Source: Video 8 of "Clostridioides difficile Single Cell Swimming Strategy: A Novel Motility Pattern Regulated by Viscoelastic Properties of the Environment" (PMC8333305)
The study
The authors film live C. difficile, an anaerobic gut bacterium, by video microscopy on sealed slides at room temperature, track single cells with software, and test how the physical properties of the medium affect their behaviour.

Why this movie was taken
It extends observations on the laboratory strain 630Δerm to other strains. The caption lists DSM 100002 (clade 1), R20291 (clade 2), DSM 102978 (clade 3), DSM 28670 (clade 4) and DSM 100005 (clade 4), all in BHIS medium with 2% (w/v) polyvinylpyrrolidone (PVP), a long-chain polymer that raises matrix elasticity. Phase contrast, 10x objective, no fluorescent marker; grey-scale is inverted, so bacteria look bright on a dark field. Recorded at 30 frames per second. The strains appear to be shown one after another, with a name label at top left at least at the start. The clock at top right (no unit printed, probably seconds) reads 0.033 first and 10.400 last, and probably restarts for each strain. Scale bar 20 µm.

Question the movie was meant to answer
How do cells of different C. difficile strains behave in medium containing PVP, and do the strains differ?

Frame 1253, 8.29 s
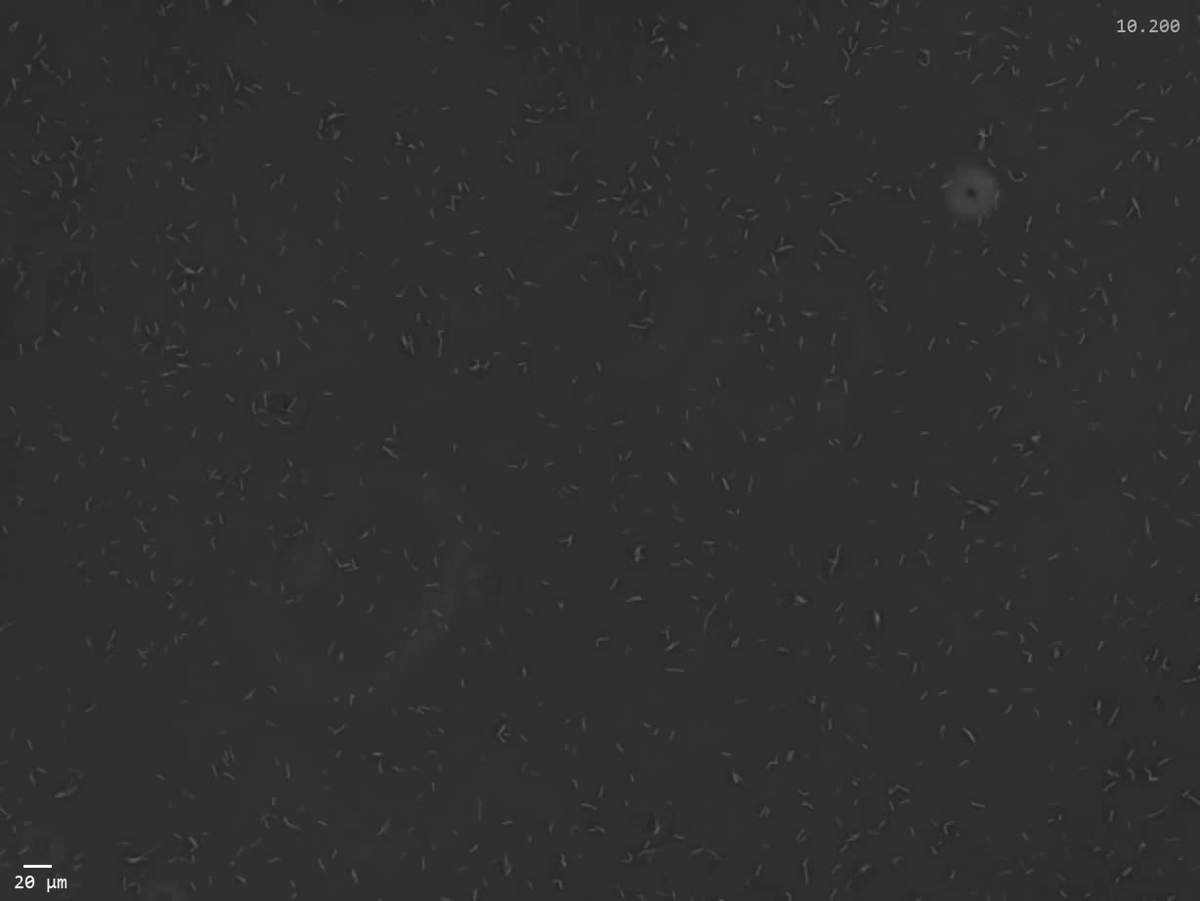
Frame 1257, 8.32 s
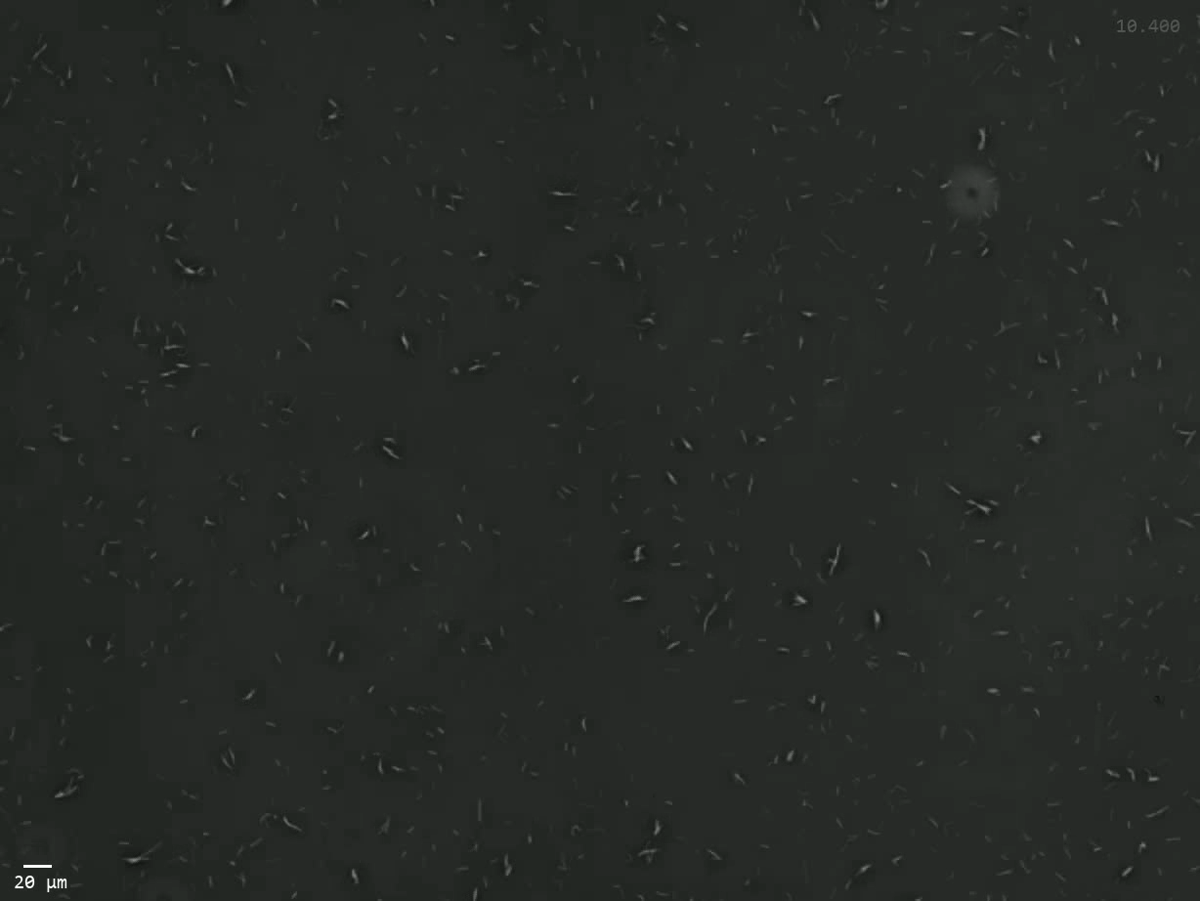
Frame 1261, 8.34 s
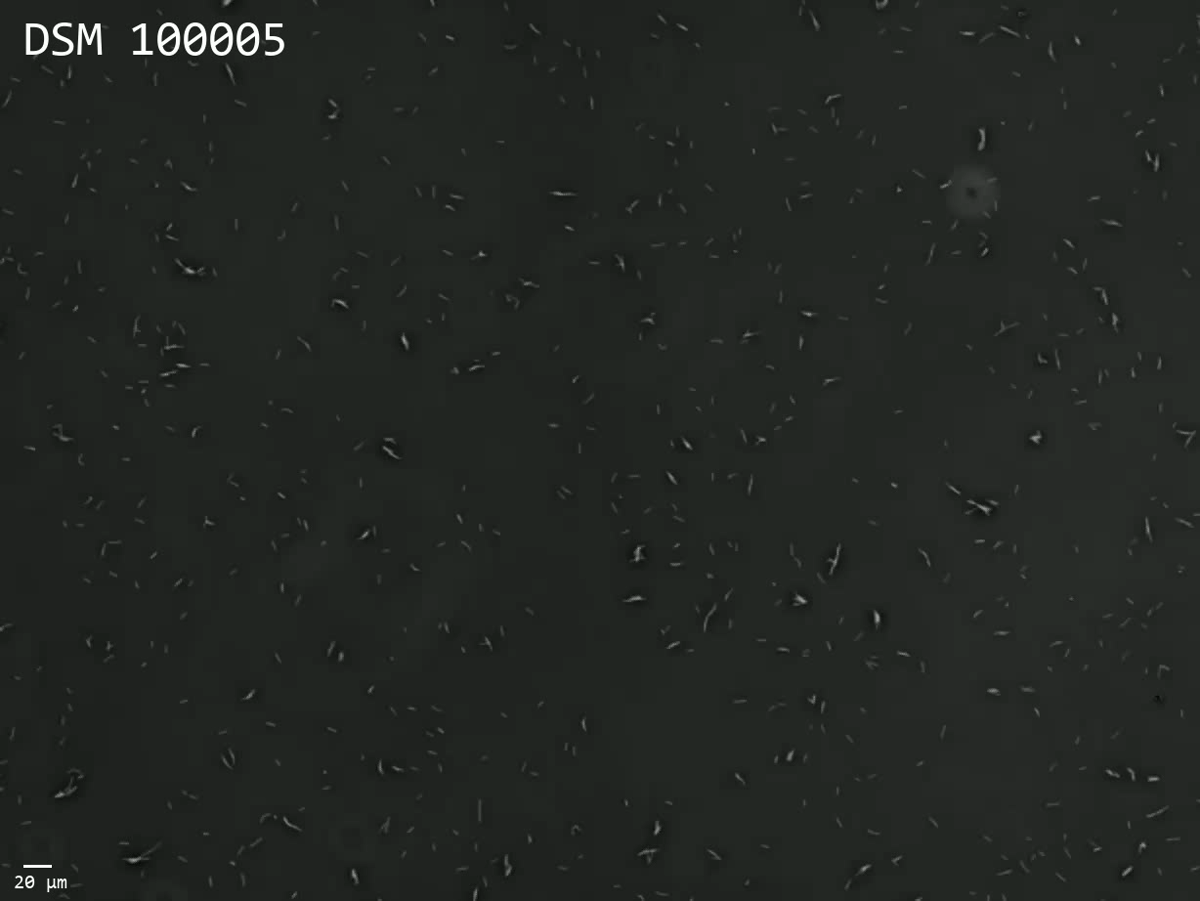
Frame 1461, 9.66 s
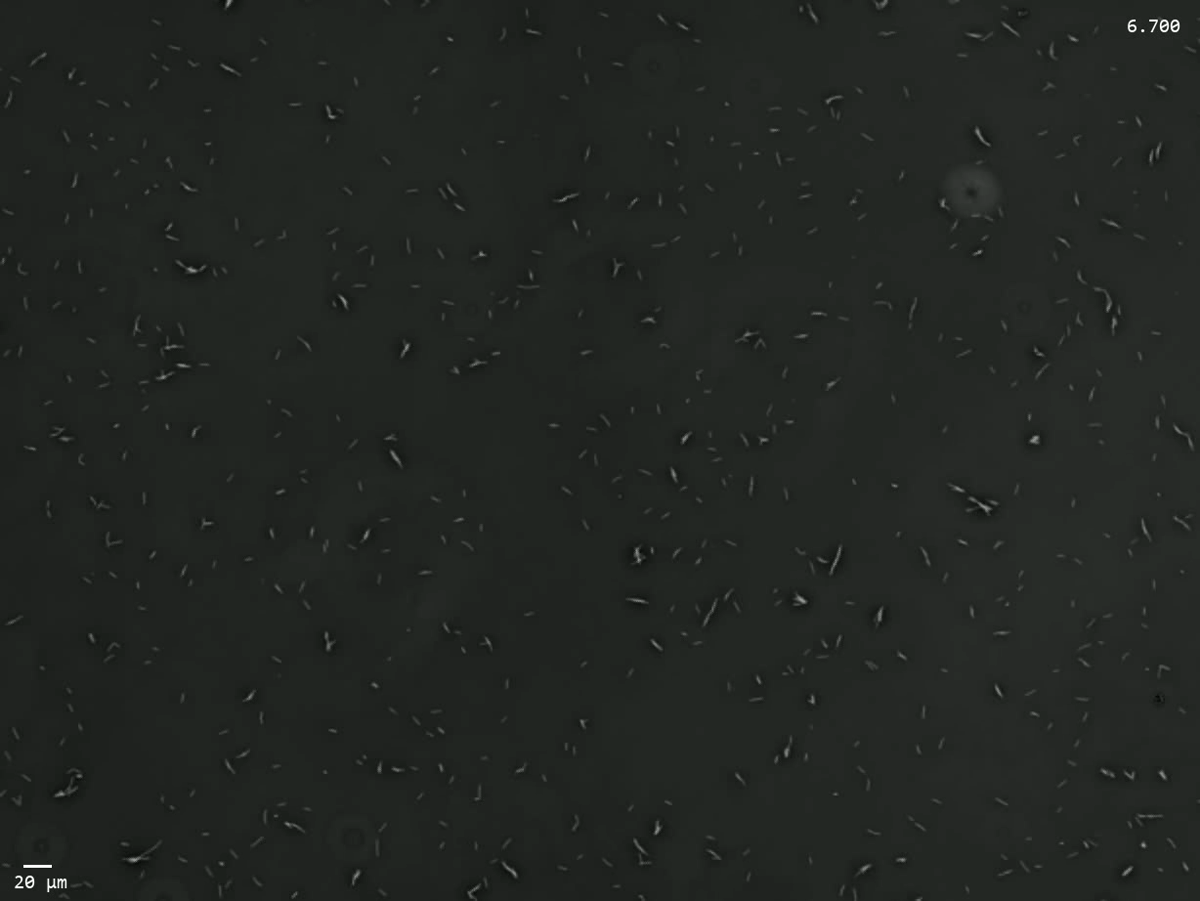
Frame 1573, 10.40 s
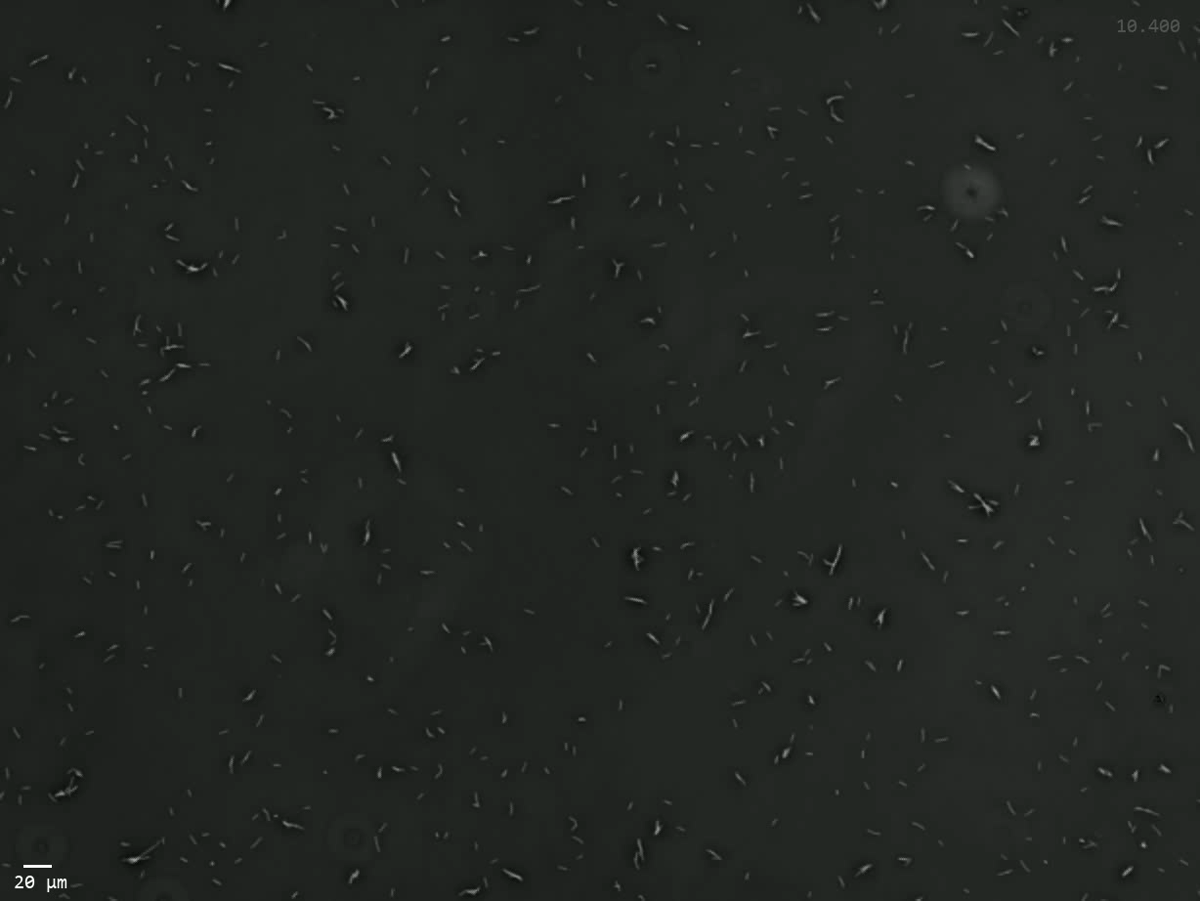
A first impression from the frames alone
DSM 100005 swimmers may be two subpopulations: rods that never reverse and rods that reverse every ~2 s. Tracks in the notes show about half of the swimmers making no reversal in 6.4 s, while the others reverse at intervals of about 2 s. If every cell switched at random with a 2 s mean, only about 4% (exp(-3.2)) should show no reversal in 6.4 s. So one shared switching rate does not fit easily, and cells of a single culture may differ stably in motor switching (chemotaxis signalling level, phase variation or cell age). Caveat: the short window biases observed intervals downward. The mechanism is inference.

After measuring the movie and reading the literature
Fast cells swim straight; slow cells keep reversing
In one 10-second film of one C. difficile strain in a polymer medium, 73 of 190 swimming cells, mostly the faster ones, never turned back while mostly slower cells around them reversed every few seconds, which one shared random reversal rate does not explain.

What cannot be settled comes first. DSM 100005 was filmed once with PVP, for 10 s, so nobody can say from this movie whether a cell that does not reverse stays that way, and no cause can be tested.

Within that limit, the cells do differ. I tracked 190 swimmers for about 10 s. Seventy-three made no reversal, where one shared rate expects 46 (p=0.002 for overdispersion). The excess holds over cut-offs. The best count model is a class that does not reverse (29-36%) plus reversers at about 0.2 per second; it beats graded rates by 38 AIC units even if intervals may be regular. A stricter detector gives a weaker excess and little to choose between classes and graded rates. The detector found 160 of 162 spliced reversals, but only in fast tracks.

The reader's arithmetic was off: the mean is one reversal in 7 s, so 24% should show none by chance, not 4%; the 2 s interval is short-window bias.

The reader missed speed. Away from reversals, non-reversers run at a median 5.8 µm/s and reversers at 2.5-3.6. Still, 21 of 69 fast cells reverse, and speed is barely bimodal. Cells that do not reverse in one half tend not to in the other, also among fast cells. Both kinds have similar length, swim in all directions and are intermixed. Depth is not excluded: non-reversers are slightly dimmer, mostly because they are faster.

It does not generalise simply. R20291 in the same movie fits one rate. In 630Δerm, faster cells reverse less at 3.2 and 3.6% PVP, but not at 1.8%, and at 1.6% the non-reversers are the slower cells. In the 60 s film of 630Δerm, each cell keeps its own rate (rho 0.75), but rates are graded; 0 of 231 cells never reversed by whole-track count, 4 of 231 by separate windows.

So I favour two behavioural states over 10 s in this film (65%), against graded individuality (25%). Permanent subpopulations remain a guess.

The paper reports the fraction of 630Δerm cells with 10 s runs and plots two-peaked path straightness at 3.2 and 3.6%, but shows DSM 100005 only as a movie and tests none of this per cell in what I opened. Smooth and zig-zag swimming in one species is known in P. aeruginosa, and individuality in turning in E. coli. This is a new case of a known kind. The authors recorded 3 min per slide; following single DSM 100005 cells there would decide it.

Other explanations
1. Graded individuality without classes: about 25%. For: 630Δerm in Movie 4, 21 of 69 fast reversers, a check. Against: a check.
2. Permanent, heritable subpopulations (stronger form of the best explanation): about 25%. Cannot be tested in 10 s. In 630Δerm over 30-60 s, 0 of 231 cells had no reversal by whole-track count, though 4 of 231 had none in every separate 10.4 s window (reversals at window edges are lost); after a zero window the next is zero in 51% of 49 cases, against 5% otherwise.
3. One shared rate plus a short window: under 3%. Window is in the model and zeros still exceed it. It does explain most of the reader's contrast.
4. Artefact (missed reversals, swaps, codec stutter, drift): about 7%. Against: splice test, tracks inspected, same code fits one rate in R20291.
5. Different depth or distance from glass: about 15-20%, not excluded, overlaps with 1 and 2. Non-reversers are dimmer (24.2 against 26.1, p=5e-6); speed-matched 24.5 against 25.1, p=0.07.
6. Patchy polymer: about 10%. The behaviours are intermixed in xy (same-label neighbours 0.61, null 0.55-0.64); not excluded along z.
7. Cell length: under 5% (p=0.43; area p=0.13).

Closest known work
Nearest: PMC8333305 (source, opened): fraction of 630Δerm cells with 10 s continuous runs, and two-peaked arc-chord plots. Left as new: the count test in DSM 100005, its agreement within cells, and the speed link there.
PMC3909247 (opened at passages): P. aeruginosa has smooth 'meander' and zig-zag 'oscillation'; 69% of 35 trajectories switch patterns. Same two behaviours, but single cells move between them.
PMC5012591 (opened at passages): clonal E. coli, broad but unimodal tumble bias. Same kind of individuality; tumbles, no zero class.
PMC4659942 (opened at passages): individuality in run-tumble and run-reverse-flick swimmers, more about turn angles.
PMC8478464 (opened at passages): V. cholerae in PVP and mucin; no non-reversing class in the passages read.
PMC10098170 (opened, search words gave no match): C. difficile speed and nutrients.
PMC8890394 (opening only): C. difficile flagellum ON/OFF phase variation, motile against non-motile.
PMC6426603 (opening only): E. coli swarmers with longer runs and higher speed.

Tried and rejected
First detector (0.6 s displacement vectors) missed slow reversals and gave a weaker excess; replaced by path simplification. Length, drift, heading and xy position rejected as causes. Brightness as depth proxy mostly follows speed, not excluded. No-PVP comparison failed for lack of swimmers. Speed alone does not account for the zeros: slow bands fit one rate (dispersion 0.79, 0.76), the 4-5 band is not rejected (12 zeros against 8.1, p=0.12), the 5-9 band has 48 against 36.5, p=0.0003. My idea that regular intervals explain the two-class fit was rejected, as was >=6 s stretches as proof of switching. A general rule 'faster cells reverse less' is rejected: absent or opposite in 630Δerm at 1.6-1.8%.

